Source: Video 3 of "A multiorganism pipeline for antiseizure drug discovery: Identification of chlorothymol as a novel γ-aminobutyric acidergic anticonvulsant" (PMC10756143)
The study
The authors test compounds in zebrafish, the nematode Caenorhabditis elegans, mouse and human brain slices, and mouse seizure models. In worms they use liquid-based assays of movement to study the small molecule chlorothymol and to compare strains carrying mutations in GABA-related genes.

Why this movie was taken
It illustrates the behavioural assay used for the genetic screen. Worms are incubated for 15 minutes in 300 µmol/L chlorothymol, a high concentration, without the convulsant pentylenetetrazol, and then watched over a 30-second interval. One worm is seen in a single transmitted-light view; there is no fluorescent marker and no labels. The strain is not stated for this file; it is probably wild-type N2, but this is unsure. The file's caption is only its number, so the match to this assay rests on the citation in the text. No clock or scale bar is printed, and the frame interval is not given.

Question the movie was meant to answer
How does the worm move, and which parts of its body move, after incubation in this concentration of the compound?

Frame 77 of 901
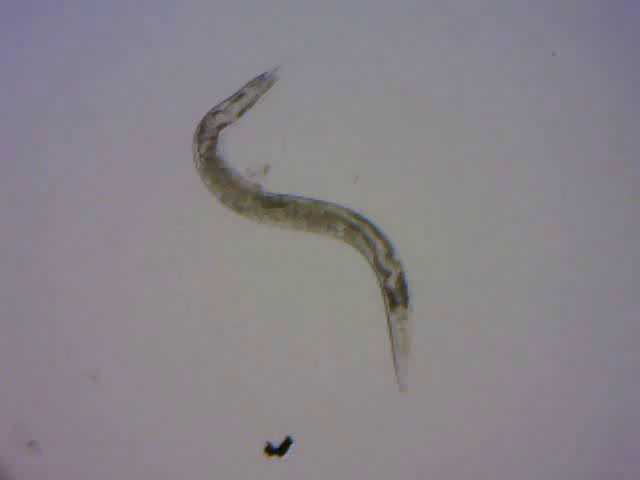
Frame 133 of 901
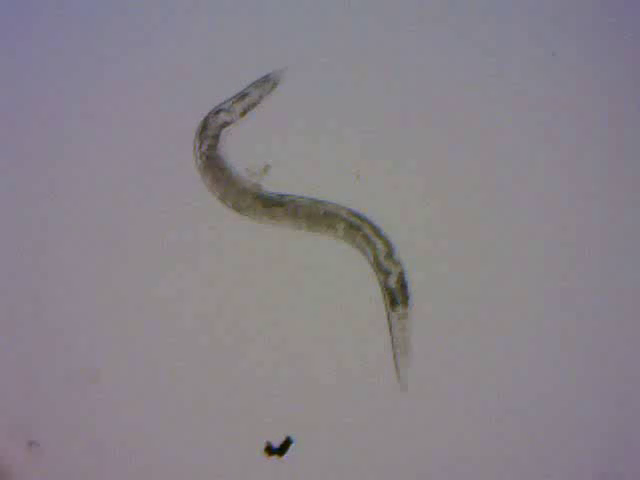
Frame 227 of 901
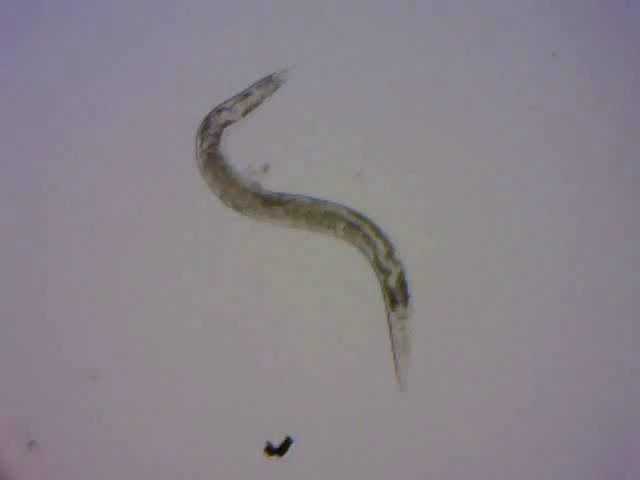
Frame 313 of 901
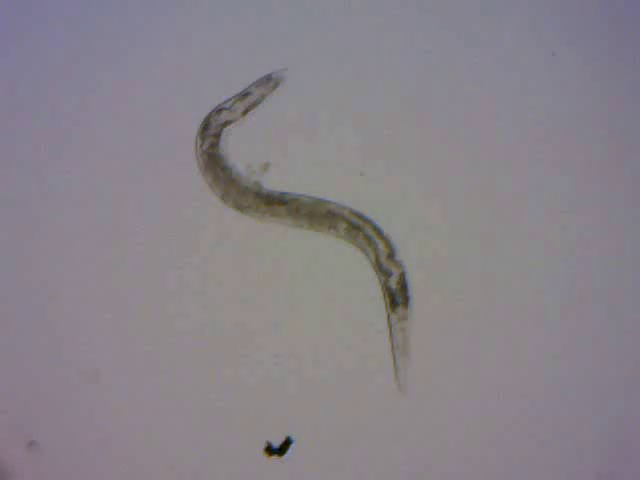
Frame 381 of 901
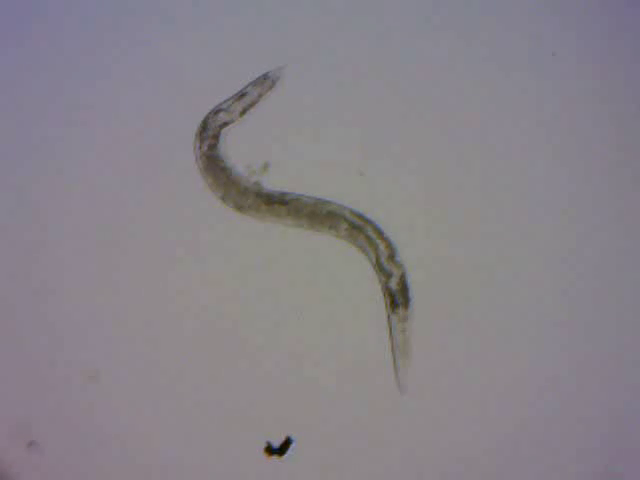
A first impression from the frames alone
A nearly paralysed worm makes one slow local curl, reverses, and then opens without settling. Seen: the end beyond the tighter bend curls in until about frame 241, turns back smoothly, regains its starting angle near frame 465 and is still opening at frame 901. My notes put this at about 7 degrees in, then about 29 degrees out, with the rate rising from about 0.7 to 1.6-1.8 degrees per second if the file spans 30 s. No stroke or travelling wave appears. Known: an overdamped elastic body with already slack muscle should relax fastest at first and then slow down, and should not deepen its bend beforehand. Inference: tension at this bend is changing over seconds, through fading inner-side tone, weak outer-side contraction or slow change in muscle calcium. It could be incomplete block, or tone lost at different times on the two sides. Rising internal pressure could also straighten a tube, but it would be expected to open the gentler bend too, and that bend largely holds.

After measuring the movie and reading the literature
A drug-paralysed worm still slowly moves its tail
In one worm filmed after a paralysing dose of chlorothymol, the tail slowly curls in, reverses and uncurls over about half a minute while the front bend barely changes, which suggests, but does not prove, that some muscle control remains.

The cause of this movement cannot be tested with the files available: there is one worm at this dose, no dead or relaxed control and no calcium signal. What follows is a confirmed observation and an inference.

After a paralysing dose of chlorothymol the worm does not swim, yet one end is not still. That end is probably the tail, because the gut runs almost to its tip, whereas the other end has the clear stretch and bulb of the pharynx. From about frame 61 the tail bend deepens by 7 degrees, peaks near frames 229-241, passes its starting angle near frames 421-465 and ends 26 degrees more open than at the start. If the file spans 30 s, opening runs from 1.1 to about 2.4 degrees per second. Texture landmarks show the same course. In 12 of 12 choices of body window the bend deepens, reverses and opens faster in its later half; in 4 of 12 it slows slightly at the very end, so 'accelerating to the last frame' is not secure. The anterior bend changes by less than 2 degrees.

It is not an imaging artefact. A fleck on the glass is fixed, no frames repeat, and a free speck drifts to the right with the mid-body while the tail swings left. Some tilt or roll is possible, since segment lengths change by 4-7% in projection, but a whole-body roll should alter both bends.

Simple viscous relaxation is a poor account: in undrugged worms it takes about 0.3 s even in viscous dextran. I favour residual, slowly changing muscle tone in an incompletely blocked worm, at about 65%. Uneven loss of tone without any command is the main rival. The near-fixed centroid excludes only outside force. The reader's interpretation is therefore partly supported: changing tension is likely, its source unknown.

The other films make this look ordinary. One of three, Video 1, shows slow, uneven, reversing end bends, but chiefly at the head and several times faster. Video 2 shows a slow regular wave, and Video 4, with bicuculline, thrashing.

The paper does not describe or plot this movement; Figure 3 gives only fractions resistant. Its supplement, however, defines paralysis as ten seconds of limited movement without head or tail crossing the body axis, so residual movement was anticipated and this worm would probably still count as paralysed. Related terpenoids paralyse worms without lengthening them, and stationary but not slack worms are described under ivermectin. What is left as new is one worm's time course and its place in the tail: a modest case of incomplete paralysis.

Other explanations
1. Tone lost unevenly on the two sides as the drug keeps acting, with no motor command (about 20%). For: long one-way opening. Against: the 7-deg inward phase needs the two sides to fail in sequence. Not tested.
2. Passive creep, swelling or internal pressure (about 8%). For: smooth motion; slight late slowing in 4 of 12 settings; total length about 1% longer, within its noise. Against: inward phase, faster second half, only one bend opens.
3. Flow, drift, roll or tilt (about 5%). For: free speck and mid-body drift together; the tail segment shortens 4% in projection and the segment at the bend lengthens 7%, so some tilt, roll or landmark slip is possible. Against: the tail goes the other way; a whole-body roll should alter both bends.
4. Other (about 2%), including a defecation contraction, which is established to be a brief axial shortening; not seen here.
Light arousal could trigger residual movement (PMC13110406), but that was strong blue or UV light giving twitches and full waves, neither seen here. Untested.

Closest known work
Nearest: PMC10756143 (source; opened: text, Figs 2 and 3, supplement text). Same: same assay and dose, and residual 'limited movement' is built into the score. Left as new: only the time course and its location in the tail, in one worm.
PMC6901230 (opened by passages): thymol and carvacrol paralyse C. elegans without a change in length ('isometric'). Differs: agar, mM doses, 2 h, no posture dynamics.
PMC3990606 (opened by passages): flaccid, spastic and 'stationary' paralysis, the last keeping rigidity and response to prodding. Differs: ivermectin and piperazine, no slow spontaneous bending.
PMC8560089 (opened by passages): bending relaxation time; no paralysing drug.
PMC6200019 (opened by passages): same group's assay, paralysed posterior under PTZ. Differs: here the posterior moves.
PMC13110406 (opened): light-induced movement in ivermectin-paralysed worms. Differs: drug, light, full waves.
PMC10978802 (opened by passages): softening and pressure loss under neuromuscular drugs; no bending dynamics.

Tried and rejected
Camera drift, splices or repeated frames: none. Flow pushing the tail: wrong direction. Midline tip error: estimated length varies 424-454 px, so the angle was repeated with texture landmarks and 12 window choices. Withdrawn after that: 'still accelerating at the last frame' (4 of 12 against) and the centroid as evidence for active force (it excludes only outside force). A shift of the curvature peak near frame 400 coincides with a change in estimated length and is not claimed as a wave, but it also means a small local shift cannot be ruled out. Video 4 angles include tracker errors from about 4 to 7 s, and Video 1 has failed midlines near 9-11 s. Searches on residual or regional paralysis found nothing closer.

